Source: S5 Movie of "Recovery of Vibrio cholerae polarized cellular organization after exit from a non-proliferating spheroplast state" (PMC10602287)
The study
The rod-shaped bacterium Vibrio cholerae turns into non-proliferating, wall-deficient spherical cells (spheroplasts) when exposed to L-arabinose. The authors remove the L-arabinose and use live video-microscopy to follow cell shape and internal organization, testing the roles of cell-wall synthesis, division, chromosome and polarity factors.

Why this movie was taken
It is part of the basic description of single spheroplasts after L-arabinose removal, with no inhibitor. Cells are an N16961 derivative, treated with 0.2% L-arabinose for 7 to 10 h, washed and placed on an M9 minimal medium agarose pad at 30°C. Left panel: bright field, reconstructed from a stack of 32 focal positions. Right panel: red fluorescence at one focal plane, from mCherry exported to the periplasm (the space between the inner and outer membranes), so red reports the periplasm. One frame every 5 min, 135 frames. No clock or scale bar is printed.

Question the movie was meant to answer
After L-arabinose removal, how do the shape of the cell and the distribution of its periplasm change over time, and what becomes of the original cell?

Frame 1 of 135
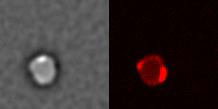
Vibrio cholerae is normally a slightly curved rod whose shape is held by peptidoglycan, a thin mesh lying in the periplasm between the inner and outer membranes. In growing rods, MreB-guided synthases add wall along the sides and FtsZ-directed synthases build the septum, so the envelope widens little as the cell lengthens and divides. L-arabinose has left this cell wall-deficient. Without the mesh, turgor and membrane tension round the cell up, and the outer membrane probably carries much of the load. With the sugar now washed away, the movie tests whether such a cell can rebuild a wall and regain an axis with no rod template to copy, or whether it stays round or lyses.

At the start, the cell is a single, slightly uneven spheroplast, and its envelope still holds its contents: exported mCherry outlines a dim cytoplasm and has not leaked away. The periplasm is far from uniform, however. It is a thin rim over most of the surface but swells into two pockets on roughly opposite sides, one much larger, where the inner membrane has probably pulled away from the outer. Whether these pockets mark future poles or are simply slack in the envelope cannot be judged yet.

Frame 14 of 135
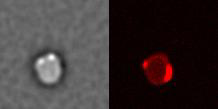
For about 65 minutes after the sugar's removal the spheroplast holds its form: it neither enlarges appreciably nor elongates, and mCherry stays inside the envelope. Untreated V. cholerae would probably have lengthened visibly in this time, so the cell seems to be in a lag, probably clearing residual arabinose effects and restarting metabolism and precursor supply before any net growth. Wall synthesis could already have resumed without changing the outline; this movie carries no marker for it.

The two periplasmic pockets also stay in place relative to each other. The large one remains a broad crescent with a fairly straight inner face, while the small one contracts slightly into a tighter knob. Such stability suggests that the inner membrane's retreat is held locally, perhaps by leftover wall or envelope attachments, rather than being freely flowing slack. In bright field, the single bright patch becomes two by the end, which could reflect slight surface reshaping or a change in focus, and is not evidence of division.

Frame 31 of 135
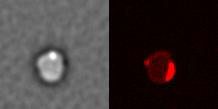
The spheroplast is still in its lag two and a half hours after arabinose removal: it stays a single rounded body, with no clear enlargement, elongation or constriction. It has not lysed, since mCherry remains inside the envelope. A holding state this long suggests that rebuilding a working wall-synthesis system, rather than simply losing the sugar, sets the pace, though a cell that never recovers would so far look the same.

The periplasm outside the large pocket is fading evenly: the small pocket and the thin rim each lose about a third of their mCherry over these 85 minutes, while the large pocket keeps its place and its flat inner face. A loss shared by both does not single out the small pocket as a place where the inner membrane is settling back. It fits bleaching, or periplasmic fluid being drawn from the whole shell toward the large pocket, which is too saturated to show a gain or a loss.

The two bright-field patches noted earlier merge and separate repeatedly, so they do not indicate lasting reshaping.

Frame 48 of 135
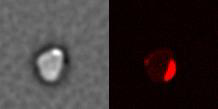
The spheroplast is beginning to lose its roundness almost four hours after arabinose removal, although it has not clearly started net growth. Its dense body gradually becomes wedge-shaped, with a blunt corner beside the upper end of the large periplasmic pocket and a narrower opposite end. From about frame 39 the bright patch stays at that corner, so this reshaping looks more lasting than the earlier fluctuations. The mCherry outline hardly enlarges, which suggests the cytoplasm is mainly being remodelled within an existing outer membrane.

The large pocket broadens toward its lower end and its inner face tilts, matching the straight flank of the dense body, so the inner membrane probably shifts there. The small pocket and thin rim continue to fade; periplasm may be collecting in the large pocket, but bleaching remains possible. Local wall insertion could be stiffening parts of the envelope, though uneven turgor or membrane tension could also produce this corner. No constriction or lasting rod axis is evident yet.

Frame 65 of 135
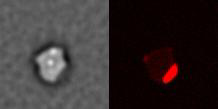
The spheroplast is becoming many-cornered: it has lost its round form but has not chosen a single rod axis. Over these 85 minutes the single wedge gives way to several corners. One lies at the small periplasmic pocket, and another appears from about frame 57 on the flank facing the large pocket, with a shallow indentation above it by frame 65. The dim mCherry outline also becomes angular, so the outer envelope is now deforming too. Overall size changes little.

The large pocket's upper end withdraws, leaving a compact, oblique bar on the lower flank. Cytoplasm probably advances into the vacated space as the inner membrane moves back toward the outer. The small pocket persists as a knob, so its earlier fading was not a steady disappearance.

Patchy wall insertion could be stiffening separate regions, as irregular shapes precede rods in other recovering wall-deficient bacteria, but turgor loss could also make the surface angular. The bright patch splits and one part moves centrally, so its earlier position was not a reliable sign of lasting reshaping.

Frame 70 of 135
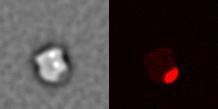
The spheroplast is drawing its slack periplasm into one compartment while its cytoplasm pushes out into more distinct corners. The small pocket's mCherry knob survives to frame 66, then is gone by the next frame, five minutes later, while the dim outline around it remains. Bleaching would not act so abruptly at one spot. Cytoplasm probably filled that corner and displaced the fluid through the continuous periplasm, although the knob could also have left the single focal plane.

The large pocket shortens more gradually from a bar to a plump oval as its upper end withdraws further. In bright field, the dense body becomes notched beside it, leaving a pale, rounded bulge, so the inner membrane probably now curves inward there beneath an intact outer membrane. The indentation above the flank corner deepens too.

Corners that persist and sharpen fit local stiffening by new wall better than passing tension changes, but turgor loss is not excluded. Overall size barely changes, and no single axis dominates.

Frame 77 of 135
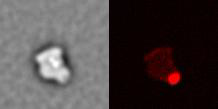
The spheroplast is rounding its remaining slack periplasm into a bleb and begins to push cytoplasm into it. Over 35 minutes the mCherry pocket shortens from an oblique oval to a near-sphere, loses about a quarter of its area and shifts outward. In bright field, the pale bulge that filled out the notch becomes a distinct lobe, joined to the body by a broad neck, and from about frame 73 it brightens from background level to more than half the brightness of the body. Dense material entering under a shrinking pocket is most simply cytoplasm bulging in behind the inner membrane, although the single-plane mCherry cannot show how deep it reaches. Tension probably helps round the pocket, since a sphere encloses a given volume with the least membrane.

The displaced fluid seems to spread through the continuous periplasm: the dim signal over the rest of the body, which had been fading for hours, rises by nearly half as the pocket shrinks. This argues against bleaching as the main cause of the earlier fading, though fresh export or focus could contribute.

The body's other corners persist. The lobe remains attached, and the dense body as a whole has not enlarged or elongated.

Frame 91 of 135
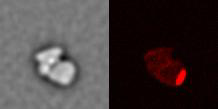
The cell first fills its bleb with existing cytoplasm and then, about seven hours after arabinose removal, begins clear net growth centred on that lobe. From frame 77 to about 85 the lobe swells while the old body loses some of its lower flank and the total dense area stays constant, so the lobe's early volume is probably transferred cytoplasm. From about frame 86 the total rises, by some 15% at frame 91. New envelope is probably being added mainly around the lobe, while the older surface stays stiff or inactive.

The mCherry sphere is pushed outward and flattened into a lens capping the far side of a dim interior, so the inner membrane has advanced almost to the outer one. The pocket shrinks further until about frame 85 while the periplasm around the old body brightens, so much of the displaced fluid seems to spread as a thin layer round the whole cell. The two parts therefore still probably share one periplasm.

A groove sharpens between them, and a faint mCherry line borders the lobe's inner side by frame 89. That could be a folded envelope, overlap or an early septum; separation is not shown.

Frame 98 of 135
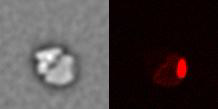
The cell gathers its spread-out periplasm back into the lobe, which now behaves as a cell in its own right. Between frames 92 and 98 the old body loses about three quarters of its mCherry, falling fastest over frames 92 to 95. The lobe's dim rim loses only about a fifth, and its bright cap grows by almost half in area, so the fluid is probably drawn or squeezed from the old body into the lobe rather than lost through a leak. A likely cause is the outer membrane closing tightly onto the old body, perhaps as its new wall matures. Saturation of the cap prevents a strict balance, and a focus shift could contribute.

By frame 95 a closed mCherry outline surrounds the lobe, and the sharply different brightness of the two parts persists, so exchange between them is probably now restricted. The old body stays dense in bright field and has not emptied its cytoplasm.

A dark cleft extends between the two as the lobe spreads along the old flank. The cap swings with it by frame 95, through inner-membrane movement or turning of the lobe, then shortens and thickens. The lobe is broad and cornered, not yet a rod. FtsZ-driven division could have made the split, but no division marker shows it.

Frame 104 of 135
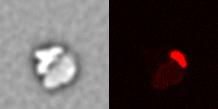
The lobe is probably pivoting as a unit against the old body, which fits its being a largely separate cell that remains stuck to the parent. It hardly moves until frame 101. Then, within five minutes, its corners and mCherry cap turn together by roughly 45 degrees, while the old body stays still. Envelope growth would be unlikely to reposition all these features so quickly. A release of pressure or adhesion between the two is more plausible.

The lobe also changes shape. It becomes more oblong along the cleft, and its cap bends into a longer crescent over one end. This could be a first rod-like axis, but viewing a turned, irregular cell could look similar, and overall size increases by only a few per cent.

The old body keeps its angular outline and remains almost without mCherry. Its limbs lengthen too little to be sure of growth. The lobe's rim also fades, so bleaching or slow loss continues.

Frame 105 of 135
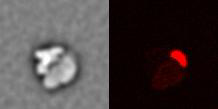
The lobe holds its new position over these five minutes, so the sudden pivot was a discrete slip and not the start of continuous turning. The old body stays fixed, angular and nearly free of mCherry, still with no sign of growth.

Within the lobe, a shallow indentation on the flank away from the old body looks sharper, and a faint darker band now runs inward from it, giving the lobe a larger part near the mCherry cap and a smaller part at the opposite end. This could be the start of a constriction or a fold between unevenly growing regions. However, the whole bright-field image also darkens, which could exaggerate it, and no mCherry line crosses the lobe there as a septum's periplasm might. It needs to persist and deepen before it counts as division.

The cap is marginally plumper but keeps its place at the same end, so the periplasmic pocket remains stably held. Overall size does not measurably change.

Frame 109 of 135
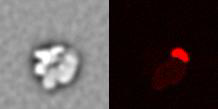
The lobe is remodelling into two unequal parts, and the indentation flagged in my last note now looks real: it persists and deepens over these 20 minutes, although the bright-field background brightens again. The dim mCherry outline dips at the same flank by frames 108 to 109, so the outer envelope follows the notch. No mCherry line crosses the lobe, and the dim signal is equally strong on both sides of the notch, so an early constriction and a fold between unevenly growing wall regions both remain possible.

The larger part extends slightly toward and beside the cap while the smaller end stays put as a rounded knob. The cap tilts gradually, moves outward a little and gains a more concave inner face. Unlike the earlier slip, this probably reflects local envelope growth, with cytoplasm pressing against the pocket, though some turning of the larger part may contribute.

The old body is starting to change too: its lower corner and the arm beside the capped end become more distinct and each reaches slightly farther out, by under a tenth. This may be the beginning of outgrowth from its corners, in a body that has lost most of its mCherry.

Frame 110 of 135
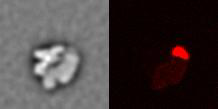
The lobe keeps advancing at its capped end, pushing its periplasmic pocket outward rather than filling it. Over these five minutes the mCherry cap shifts slightly away from the lobe's centre and becomes plumper, and the dim outline beneath it follows. The smaller knob at the opposite end stays put, so this is probably slight local extension rather than another pivot, though a small tilt could contribute. The cap's inner face also flattens, so the concavity in my last note was not a steady trend; the inner membrane there still seems free to change shape.

The notch between the lobe's two parts persists without clearly deepening, and the darker band running inward from it is less distinct. With no mCherry line across, this gives no new support for a septum.

The old body remains almost without mCherry. Its limbs keep their positions, and any further outgrowth is too small to resolve in five minutes.

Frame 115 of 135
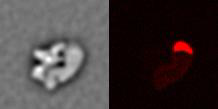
The lobe is lengthening into a curved cell with a broad capped end and a thinner tail, rather than a plain rod. Over these 25 minutes the capped end moves farther from the stationary knob, and the dim mCherry outline becomes a bent, elongated form. This fits wall synthesis beginning to work along an axis. The bend could reflect growth constrained against the old body or V. cholerae's natural curvature.

The notch does not go away: it narrows to a slit that still runs inward between the knob and the broad part, so the tail appears to fold back toward the knob. The periplasm remains equally bright on both sides, so no separation is shown.

The periplasmic cap turns to face along the new axis by about frame 112, then spreads into a polar crescent with a concave inner face by frame 115. Cytoplasm probably presses the inner membrane into the pocket, though some tilting may contribute.

The old body is growing out from its corners as well. Its arm beside the capped end lengthens by about 15% and its lower limb by nearly a third, with narrow, even widths, so wall synthesis is probably active at several corners. Dark gaps widen between these limbs and the lobe.

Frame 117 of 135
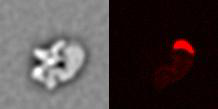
The curved cell keeps extending at its capped end over these ten minutes, slowly and without another slip. Its periplasmic cap moves slightly farther from the stationary knob, and its outer tip stretches along the convex flank. The cap's inner face stays concave, so cytoplasm probably advances behind it while the outer membrane is pushed ahead. Growth has therefore not used up the pocket, which remains held at one pole.

The bend also looks tighter, with the dim mCherry outline dipping more sharply on its inner side. Growth along the free outer flank, while the inner flank stays against the old body, would produce this. At the opposite end the slit beside the knob persists, so the thin tail still seems to loop back to it; the signal there is too faint to show a septum.

The old body continues to lengthen its limbs, by a little under a tenth each. The arm beside the capped end straightens outward as a narrow process and partly closes the upper gap, so its own growth, rather than dragging by its neighbour, is probably what moves it.

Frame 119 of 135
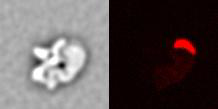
The curved cell keeps widening its arc slowly at the capped end over these ten minutes, with no new slip and no visible septum. Its free convex flank bulges slightly outward while the knob end stays put, and the mCherry cap bends into a thinner, more concave crescent whose outer tip reaches a little farther along that flank. Cytoplasm is probably still pressing into the pocket, spreading its fluid sideways under an outer membrane that stretches or grows to match.

The tail now looks like a narrow loop: the mouth of the slit closes along the outer margin, but a grey core remains inside an arch that joins the broad part to the knob. Thin, even limbs like this suggest rod-like wall growth at the end away from the pocket. The dim periplasmic outline blurs into a faint haze, so whether the loop is one compartment cannot be checked; a focus shift, bleaching or slow loss could each explain the blur.

The upper gap closes further and the lower one shrinks to a small round hole, as the old body's limbs go on lengthening slightly and stay pressed against the growing cell.

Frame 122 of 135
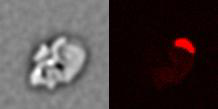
The old body is behaving as loosely linked parts rather than one stiff cell. Between frames 120 and 121, its outer arm, on the side away from the growing cell, swings sharply and then holds its new angle, now lying more nearly along the outer margin of the old body. A grey cleft separates most of it from the central bridge, so it is either hinged by a narrow link or already detached and merely stuck there. Growth is far too slow to produce such a jump, so stress stored at a contact was probably released.

The lower limb reaches about a fifth farther out over these 15 minutes and the gap beside it opens, though darkening of the whole image at frame 122 exaggerates the gaps. The arm beside the capped end also lengthens slightly, so the limbs keep growing while their links loosen.

The capped cell barely changes. Its mCherry cap stays at the same pole with a slightly flatter inner face, so this slip neither moved the cell nor opened its periplasm. Its narrow end still leads into the arch and knob, which carry clear dim mCherry while the old body's limbs carry almost none; the arch and knob therefore belong to the lobe, not to the old body.

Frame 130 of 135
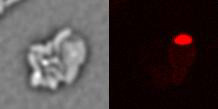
The old body keeps growing as several rod-like limbs: over these 40 minutes its arm beside the growing cell reaches about a third farther out as a slender process, and the other limbs become similarly narrow, filling the gaps between them. Near-uniform width suggests that wall synthesis is drawing rods from several corners, although they could be separate cells still clustered. The outer arm swings back against the bridge between frames 123 and 125, probably another contact slip.

The lobe-derived cell now seems to be dividing its own periplasm. From about frame 123 the arch and knob hold only about 60% of the mCherry of the capped cell's narrow end, where the two were equal before, and a lasting dark gap opens between knob and narrow end. Restricted exchange, and perhaps separation, is likely, though no septum is resolved and focus could add to the difference.

Between frames 123 and 127 the mCherry cap turns squarely onto the pole and changes from a crescent to a plump lens. Cytoplasm is therefore no longer indenting the pocket; tension probably rounds it once the cell straightens or shifts. The cell becomes club-shaped, with a notch on its free flank from about frame 127. Rods of a neighbouring colony appear at the edge of the scene from about frame 128.

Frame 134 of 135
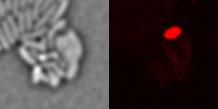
The recovering lineage now meets a proliferating neighbour colony and deforms at the contact. The colony's rods close in gradually over frames 131 to 133, then cover the remaining gap abruptly and touch the old body by frame 134. In that last step the bridge and outer arm part at their shared corner, while the lower limbs barely move. The arm beside the capped cell and the capped pole jump toward the colony rather than away from it, so simple pushing does not explain the change; adhesion or a film of liquid drawing the two clusters together is more likely, with pushing perhaps helping to spread the corner. The way the corner opens favours at least some limbs already being separate, rod-like cells. Before contact, that corner had been moving slowly outward, which fits continued limb elongation.

The capped cell's mCherry lens tilts a little from frame 131, then shifts abruptly with the arm at frame 134, leaving an oblique pole. The pocket stays intact, so it behaves as a stable, closed polar compartment. The dim periplasm traces both flanks of the cell and separates it from the fainter arch and knob, but still shows no line across the free-flank notch. Whether the arriving rods descend from recovered spheroplasts or from cells that never rounded up cannot be told.

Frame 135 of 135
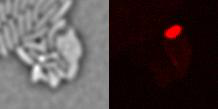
The colony stays in contact with the recovering lineage in this last step, and the old body's outer arm gives way a little more. Its outer end swings farther outward while its inner end moves less, and neighbouring rods close the gap at the opened corner. The bridge and lower limbs barely shift, so this arm is probably a separate, rod-like cell held by adhesion. In the capped cell, the mCherry lens tilts more steeply but stays closed at its pole, and no septal line crosses the notch.

After about 11 hours, the single spheroplast has not simply returned to one rod. A long lag led to patchy reshaping, outgrowth and branching, leaving a broad, club-shaped cell, a narrow arch and knob beside it that came from the same lobe, and a cluster of rod-like limbs from the old body. Wall synthesis has probably resumed at several sites. Slack periplasm, after spreading briefly round the whole cell, collected again in one polar pocket that was not reabsorbed. The old body's limbs grew almost without mCherry, whereas the arch and knob kept some. Their complete separation, and descent of the surrounding rods from this cell, remain unproven.

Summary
Peptidoglycan in the periplasm normally holds *V. cholerae* as a rod; without it, turgor and membrane tension round the cell. In antibiotic-made *V. cholerae* spheres, too, the periplasm condenses into one compartment that pushes the cytoplasm aside (PMC4401780). This spheroplast stayed intact but barely grew for almost four hours after L-arabinose removal. From about 4 to 5.8 h (frames 48-70) it became many-cornered, probably because new wall stiffened patches of its envelope. Its small mCherry pocket disappeared while the large one rounded into a bleb. From about 6 h (frame 73) cytoplasm pushed into that bleb, and part of its fluid spread thinly round the whole cell. Net growth began near 7.1 h (frame 86). At 7.6-8.1 h (frames 92-98) the mCherry gathered again in the lobe's cap while the old body lost about three quarters of its own. From about 9 h both parts grew: the lobe became a broad capped cell with a thin looping tail and knob, and the old body extended narrow limbs. A neighbouring colony joined the cluster by 11.1 h (frame 134).

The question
The movie answers this partly. The shape sequence is clear: rounded (frame 1), cornered (70), lobed (91-105), then branched (117) and finally a cluster (135). So is the periplasm: two pockets and a rim become one pocket, disperse partly (73-86), then concentrate again at one pole of the lobe-derived cell. The original cell survives and grows, but does not become a single rod. It probably splits at least in two, because the mCherry of lobe and old body diverges sharply and stays different. A second divergence, between the capped cell and its knob (from about frame 123), and contact slips (120-121, 133-134) suggest further separate rod-like cells, yet no septum is seen. Whether the broad cell itself regains normal form, and whether any arriving rods descend from this spheroplast, remain unknown.

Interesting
First, the old body's mCherry loss is probably collection, not leakage: the cap grows as the body dims. In two other movies of this study (S1 and S3) the same steps occur, with cytoplasm filling the pocket, mCherry spreading round the cell and then gathering within 10 to 20 minutes, but there it ends as a separate bleb beside a body that grows into rods. Here the pocket stayed on a lobe full of cytoplasm, so excess envelope was segregated but not shed alone. This resembles what the authors call failed periplasmic engulfment, though that match is my inference. My confidence is moderate; inner- and outer-membrane labels with full-depth fluorescence would test it.

Second, the part freed of slack periplasm makes narrow limbs early, while the pocket-bearing cell stays broad. A tight outer membrane may help rod-like wall synthesis, but this is a guess; comparing limb width with local periplasm thickness across many cells would test it. The invading rods are also almost dark, so weak reporter expression may contribute to low mCherry.

Third, cornering precedes net growth, and limbs later extend at nearly uniform width. Wall synthesis may restart at several sites before one axis dominates. My confidence is moderate. Fluorescent D-amino acids with MreB imaging should label corners first, and MreB inhibition should block limbs if this is right.

